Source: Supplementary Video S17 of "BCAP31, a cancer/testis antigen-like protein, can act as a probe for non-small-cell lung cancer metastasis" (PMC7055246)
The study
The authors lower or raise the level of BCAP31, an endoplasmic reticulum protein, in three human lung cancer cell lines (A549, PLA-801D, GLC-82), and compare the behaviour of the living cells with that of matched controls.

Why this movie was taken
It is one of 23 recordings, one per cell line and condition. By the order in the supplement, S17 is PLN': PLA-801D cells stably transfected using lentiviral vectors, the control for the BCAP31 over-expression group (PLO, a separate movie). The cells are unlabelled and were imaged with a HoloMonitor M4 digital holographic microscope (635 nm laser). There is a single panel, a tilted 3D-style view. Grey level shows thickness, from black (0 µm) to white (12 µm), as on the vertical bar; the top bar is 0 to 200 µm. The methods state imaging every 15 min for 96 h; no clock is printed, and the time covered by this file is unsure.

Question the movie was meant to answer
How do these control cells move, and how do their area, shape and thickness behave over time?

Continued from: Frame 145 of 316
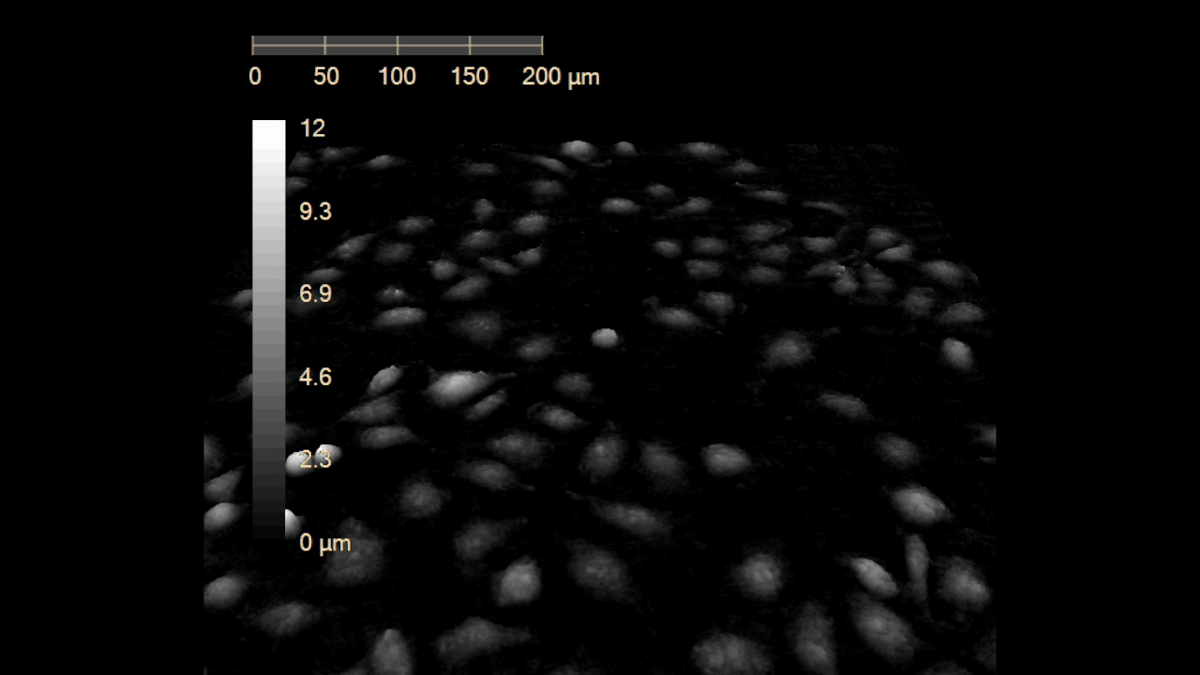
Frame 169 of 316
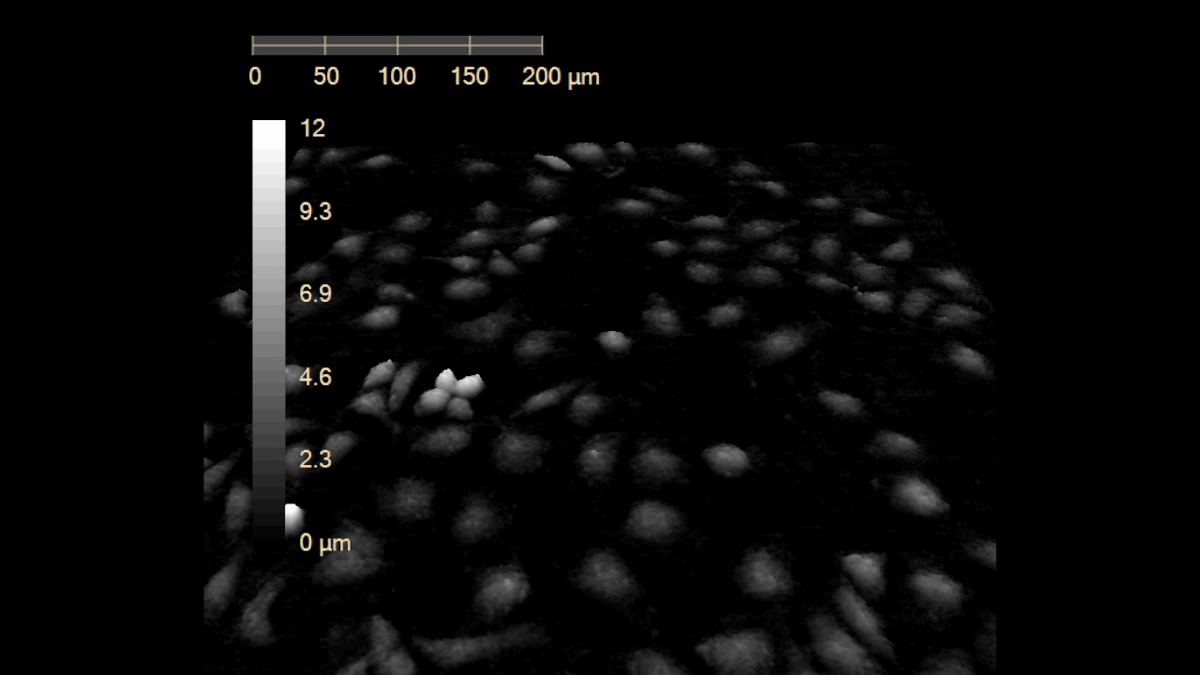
The large mid-field cell enters mitosis and probably divides three ways. It pulls in its tapered ends and quickly becomes an unusually broad sphere at the top of the thickness scale, so last interval's thickening was at least partly preparation for division rather than only migratory polarisation. It is spherical in two successive pictures, then is replaced by three thick lobes. The lower, fourth body in the rosette is most likely the small neighbour that already lay against the sphere. Three lobes from one large cell fit a multipolar spindle, known in cancer cells with extra centrosomes or doubled genomes. The timing gives no extra support: in other cultured lines multipolar mitoses take longer than bipolar ones to exit (PMC2289843), whereas this round phase is no longer than its neighbours'. Blebbing could also mimic three lobes, as it probably did earlier.

The left-edge daughters flatten meanwhile, so adhesions are probably re-forming. The small cell at the cluster's edge stays about 6 µm tall and widens only slightly without cleaving, making late mitosis unlikely and favouring delayed respreading. In the foreground, one cell stretches into a long spindle and others bend or narrow, mostly remodelling in place.

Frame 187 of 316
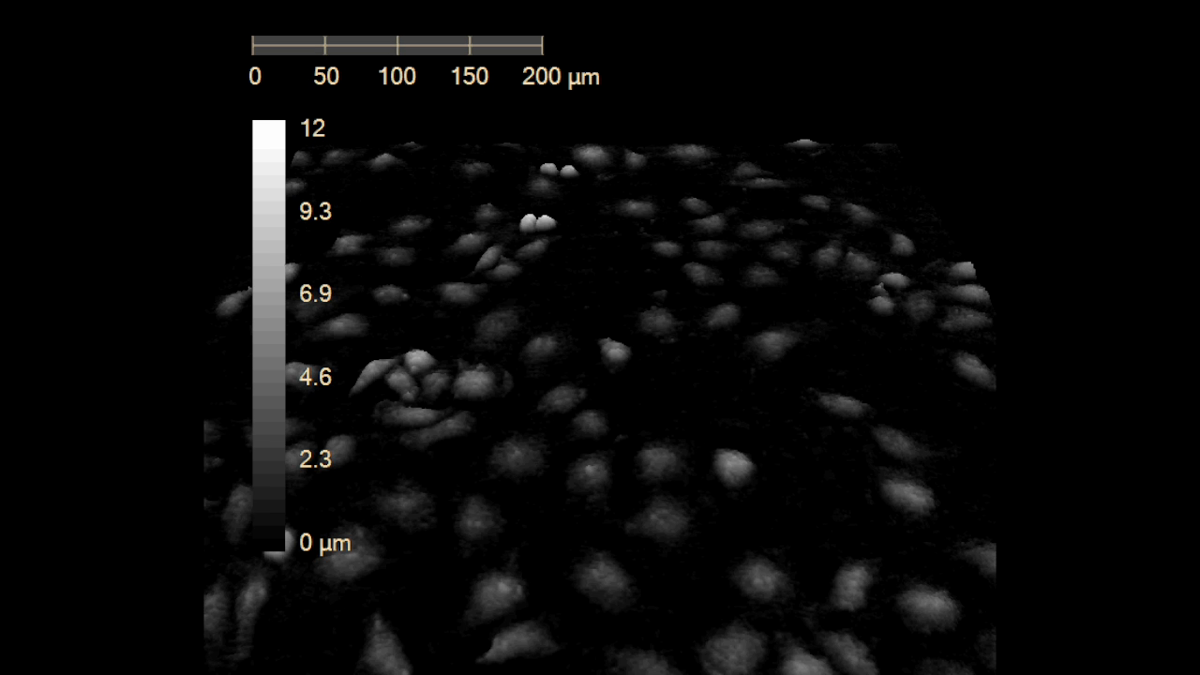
The three-way division now looks better supported, because its lobes respread as bodies instead of vanishing as blebs would. The lower-left lobe flattens first and becomes a long, low cell apart from the others, while the upper two stay thick longer and end in contact, or merged, as a broad dome fringed by a thin sheet, probably a new lamella. The dome and the bodies around it add up to one fewer than before. Two may have fused after incomplete cytokinesis, a possible outcome of a multipolar division, or one may simply overlap another.

Two distant cells round together near the top of the scale. The farther one cleaves one picture later, while its companion stays spherical for one picture more before forming two touching daughters, so mitotic duration or timing of entry differs. Only three new pictures fall in this interval, so faster steps within each mitosis are not resolved.

In the foreground, the long spindle shortens late into a thicker, tapered body, consistent with released adhesions and myosin-driven retraction.

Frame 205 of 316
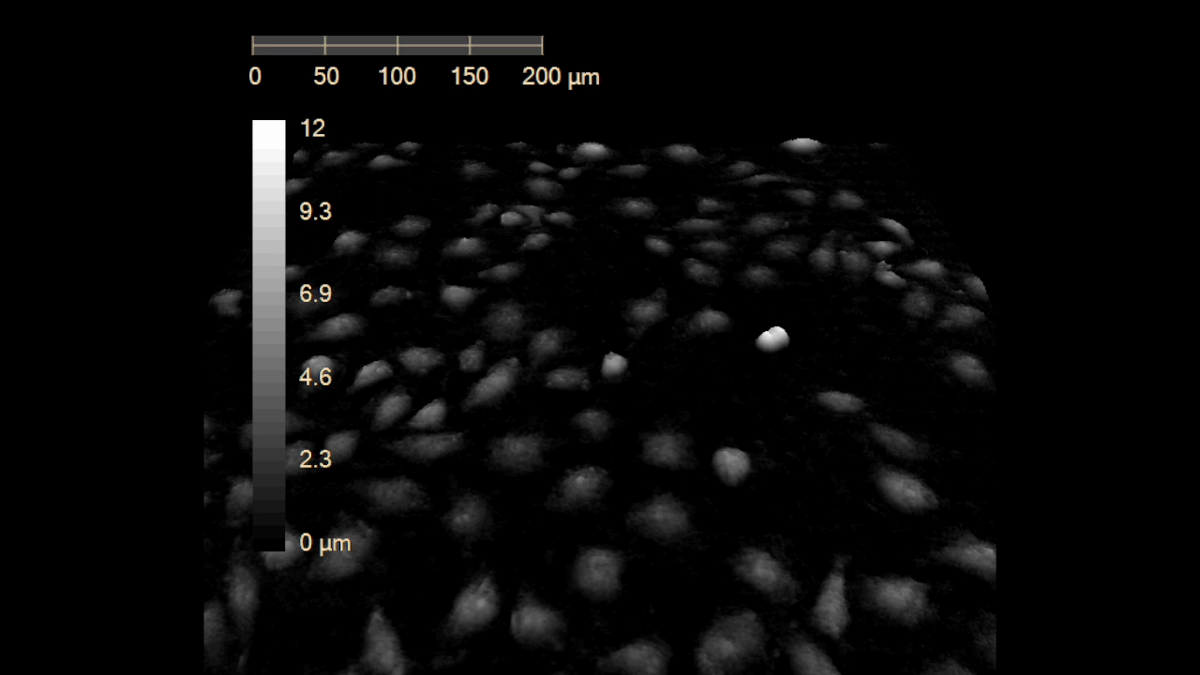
The crowded left-centre cluster disperses into single cells, so the daughters there have probably regained enough adhesion to spread independently. Seven bodies can now be told apart, one fewer than before the lobes spread. The broad dome loses its thin fringe and stretches into an oblique spindle, fitting a lamella withdrawn as the cell polarised. It never splits, and its thickness summed over its footprint is roughly one and a half times that of the neighbouring daughters, so fusion of two products of the multipolar division gains weight, though an overlapped or lost body is not excluded. The long, low daughter from the lower-left lobe contracts into a thicker body, then becomes oval.

Right of centre, a spread cell about 4 µm thick rounds to 9–11 µm and ends with a notch between two lobes, so cytokinesis is probably under way. A cell at the far edge also thickens, but shows no furrow. Both distant daughter pairs flatten quickly.

Two compact, moderately thick cells persist without dividing; their lower height and persistence favour weak spreading over mitosis. In the foreground, one cell tapers into a spindle while another draws in its pointed ends and rounds.

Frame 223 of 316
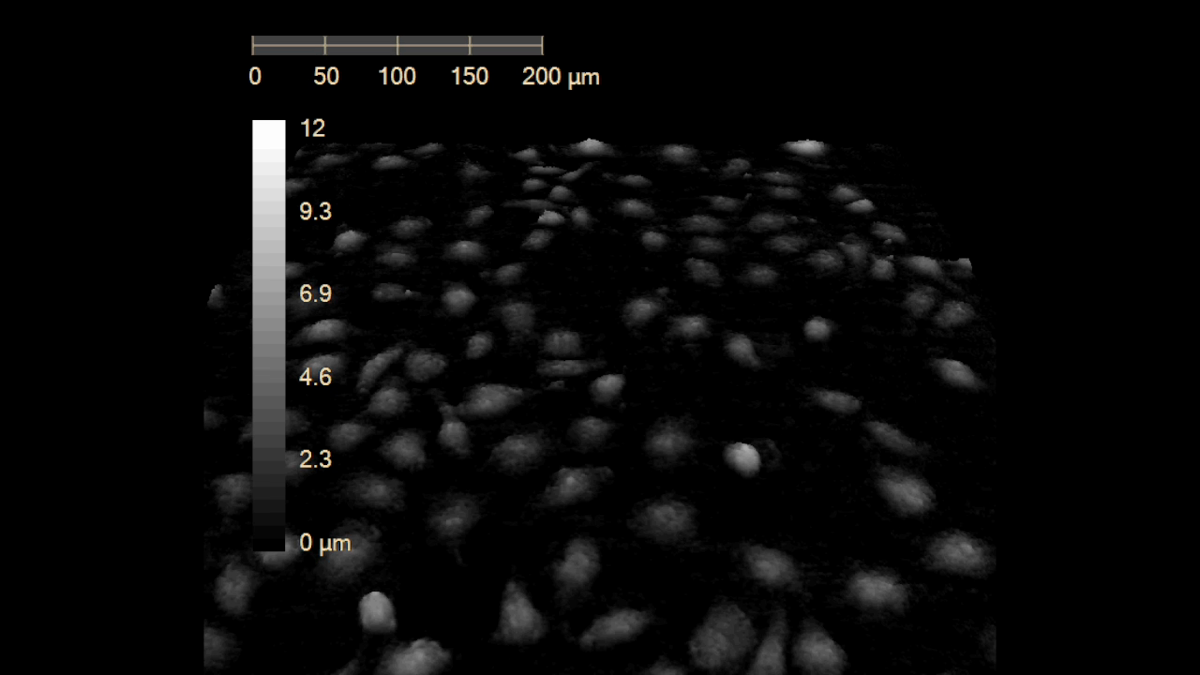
Division continues at a few scattered sites, and recent daughters spread quickly. The notched cell right of centre has completed cytokinesis: its two daughters drop to ordinary thickness within the first visible step, then move apart. In the far left-centre group, another cell rounds to the top of the scale, cleaves into touching daughters, and these flatten by the end, so rounding, division and respreading all fit in this interval.

A tapered cell in the left foreground shortens and thickens into a compact oval, probably approaching mitosis. The compact cell right of mid-field, which I attributed to weak spreading, also thickens, so mitotic entry is again possible; the faint sheet beside it could be a lamella or a flat neighbour. Neither shows a furrow. The thick far-edge cell also stays undivided.

Left of centre, the oblique spindle swings to a new axis, extends a narrow process, then largely loses it. A neighbour turns and becomes a rounded body with a slim process, consistent with actin-driven protrusion and myosin-driven retraction with little net travel.

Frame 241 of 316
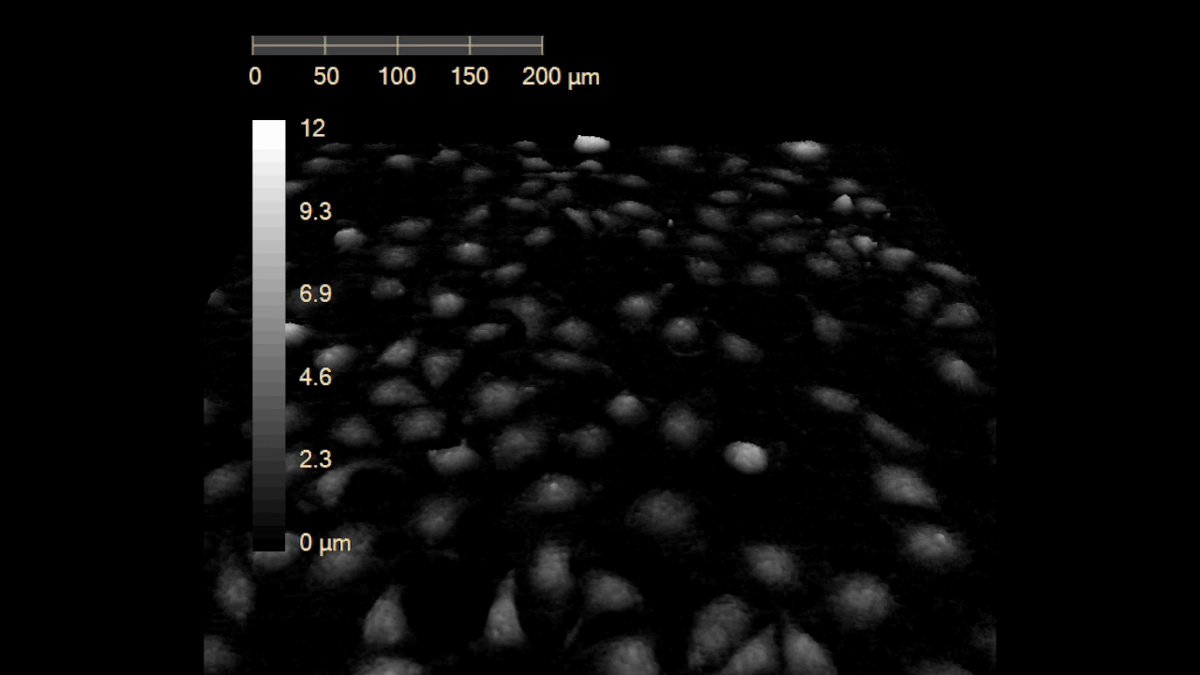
Interphase remodelling dominates while a few new cells round up. The left-foreground oval I thought was nearing mitosis lowers, broadens and tapers into a triangular body without dividing, so reversible myosin-driven contraction fits better. The compact cell right of mid-field stays thick, at about 7 µm, and undivided, and the faint thin sheet beside it persists. That height is well short of a mitotic sphere, so a weakly spread cell still carrying a lamella fits, with delayed mitotic entry also possible.

Left of centre, the cell with a slim process first lengthens it, then draws it in and becomes a transverse body, a cycle probably of actin-driven extension followed by contraction. A neighbour nearer the front ends strongly curved, with a long thin process. In the foreground, one cell narrows into a spindle and another broadens but keeps a slender tail.

A left-edge cell and one in the far right group become tall and compact midway. At the far edge, a second cell rises late from about 6 µm toward the top of the scale, whereas the one that was already thick stays near 7–8 µm. The three risers may be entering mitosis, but none shows a clear furrow.

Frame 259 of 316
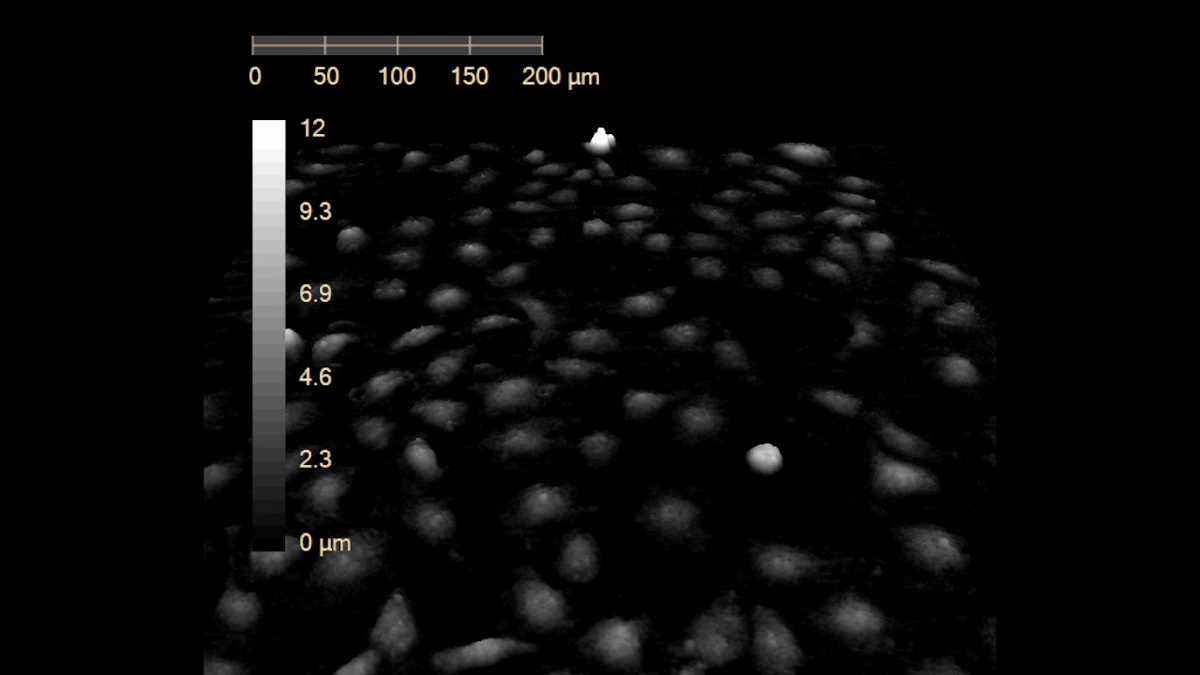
Contraction and re-extension dominate the interphase cells, and no new division is unequivocal. A foreground spindle draws in its tail, gathers into a short, thick body, then stretches along a new transverse axis, so its polarity is rebuilt rather than kept. Its neighbour also loses its slender tail and becomes oval. Left of centre, the strongly curved cell withdraws its long process early, while the transverse cell turns oblique and then abruptly shortens and thickens. Myosin-driven contraction after adhesion release probably underlies these changes, though that last cell could be entering mitosis.

The compact cell right of mid-field loses its thin sheet, narrows its footprint and rises from about 7 to 9 µm, becoming nearly spherical but not cleaving. This is a new step after a long, lower compaction, so mitotic entry is likely, with failing adhesion still possible. The recently raised far-edge cell climbs further and ends as an irregular, lobed mass at the top of the scale; blebbing cytokinesis, multipolar division and apoptotic blebbing all fit. In the far right group, the tall cell lowers to a single flat body with no daughter pair, which favours reversible contraction over division. The left-edge cell, partly hidden by the thickness bar, lowers and then rises again.

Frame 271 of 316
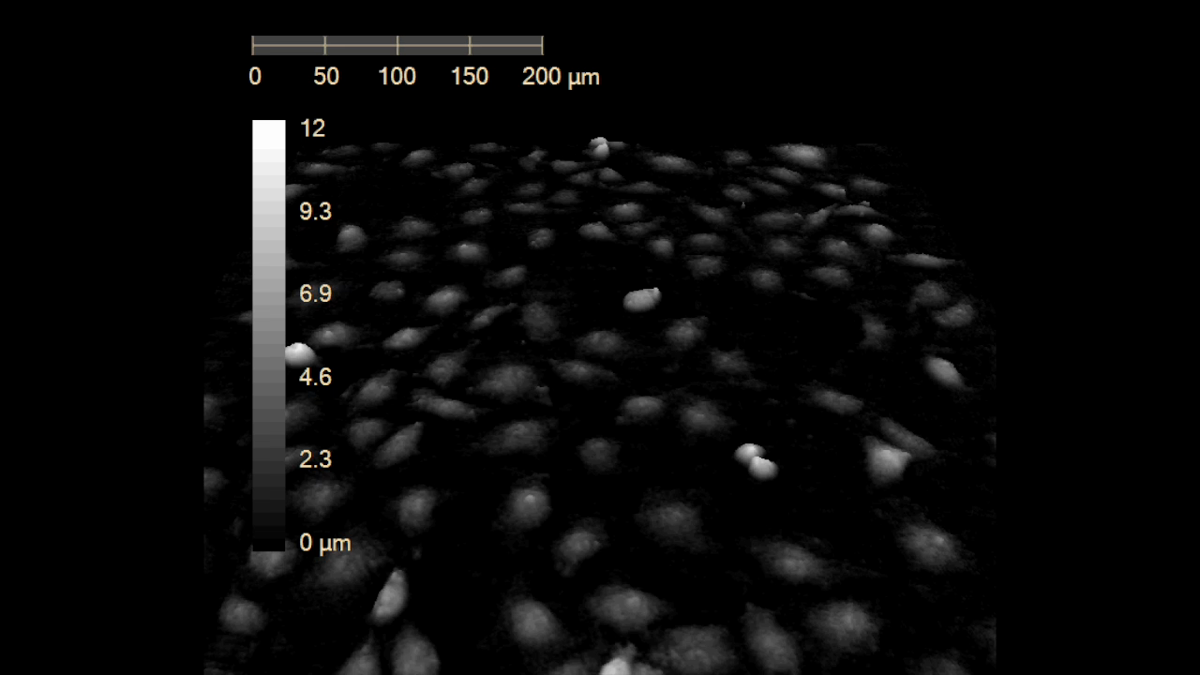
The compact cell right of mid-field rounds fully and divides, confirming that its recent rise was mitotic entry. It becomes a sphere near the top of the scale, then appears as two thick, touching daughters, showing that its cortex could assemble a working cleavage furrow. The longer, lower compaction before this was therefore a separate state, perhaps weak adhesion, and not a long mitosis.

Behind it, a broad mid-field cell shrinks its footprint late and becomes a smooth, thick oval, probably entering mitosis. The left-edge cell is also tall and rounded, without a furrow. The lobed far-edge mass persists, then drops to two smaller, lower lobes. That favours completed division, but fragmentation after death remains possible until they respread.

Left of centre, the cell that had abruptly thickened swings to a new axis and lengthens, so reversible contraction fits better than mitosis. The strongly curved cell becomes a broad, low dome. In the left foreground, the triangular cell narrows into a spindle, then gathers into a thicker body, consistent with adhesion release and myosin-driven contraction.

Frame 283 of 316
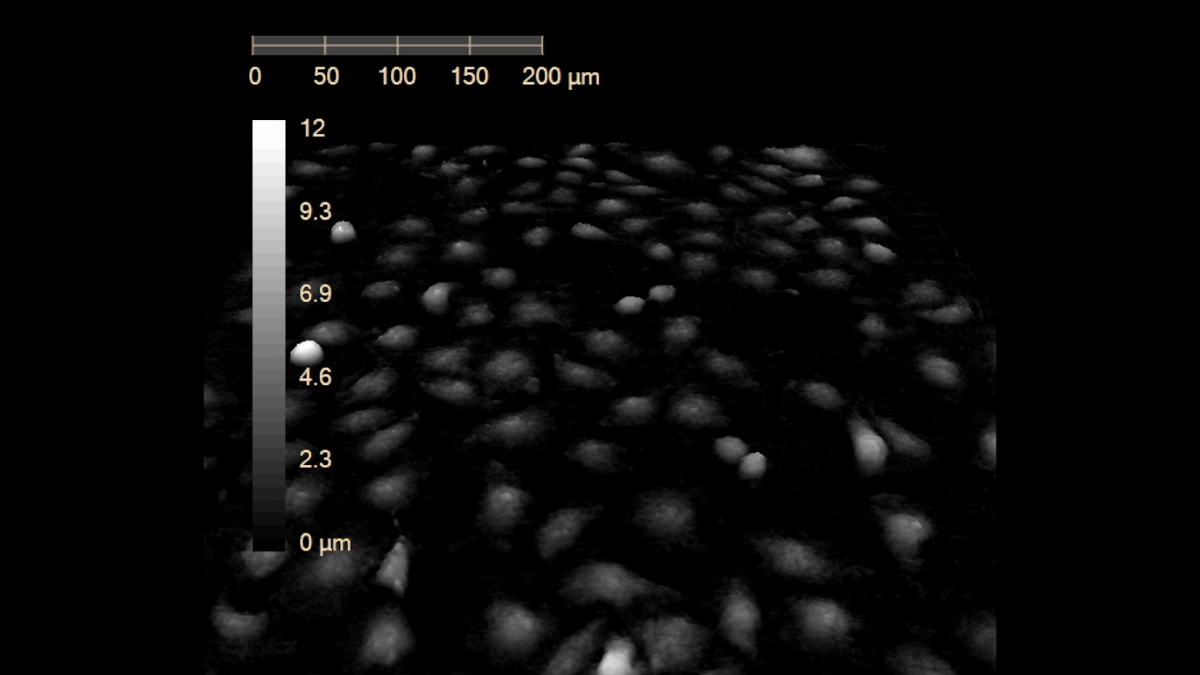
The mid-field oval completes mitosis: it first becomes rounder and taller, then is replaced by two separate, lower daughters. The earlier pair to its right behind the foreground stays in contact at first, then parts and loses height while remaining round, so adhesion and spreading are only beginning to recover. At the far edge the lobed mass gives way to low bodies; this favours division over fragmentation after death, though daughters cannot be traced in the crowd.

The left-edge cell stays spherical without a visible furrow. Its persistence suggests slow mitosis, although arrest or weak adhesion remains possible. A far-left cell becomes compact and thick late, probably entering mitosis.

Interphase cells keep reshaping. The left-foreground spindle shortens into a pear-shaped body, then becomes triangular with a thin, broken-looking strand behind it, probably a retraction fibre left where adhesion persists. On the right, a thick angular cell draws its corners into one tapered tail, consistent with myosin-driven contraction and renewed polarity.

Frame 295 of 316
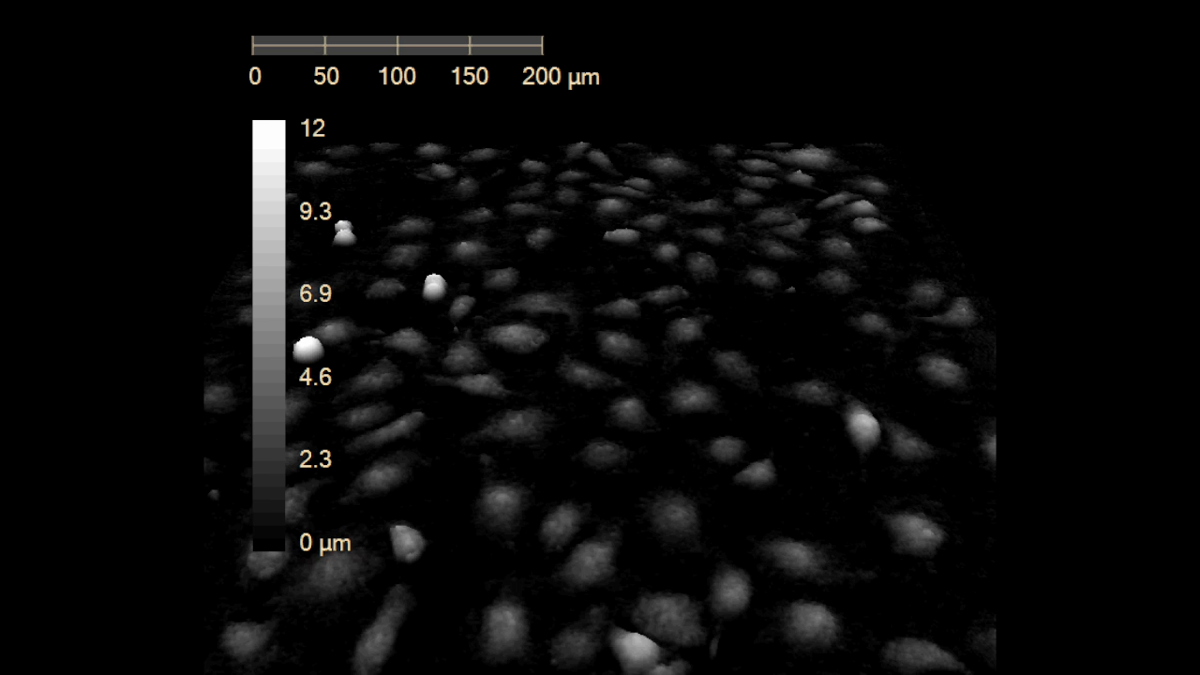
Mitosis moves forward on the left of the field while recent daughters recover. The far-left cell I flagged rises into a sphere and ends as two stacked, touching lobes, confirming division. A thick crescent-shaped cell nearer the centre draws in its outline, becomes spherical at the top of the scale, then ends as an upright two-lobed body, so cytokinesis is probably under way. The left-edge cell, by contrast, has now been tall and round in about six successive pictures, where most dividing cells here are round in only one or two. It shows no furrow, so a slow mitosis and an arrested one both fit; its smooth, steady outline gives no sign of death.

Both recent daughter pairs lower, and one nearer daughter grows pointed ends, consistent with adhesions re-forming and protrusion restarting.

In the left foreground, the triangular cell loses the strand behind it and shortens into a thick body, briefly bearing a small knob, perhaps a bleb from a tense cortex. The tapered cell on the right also largely draws in its tail and becomes oval. Either could be contracting reversibly or entering mitosis. Left of centre, a cell extends thin processes from both ends.

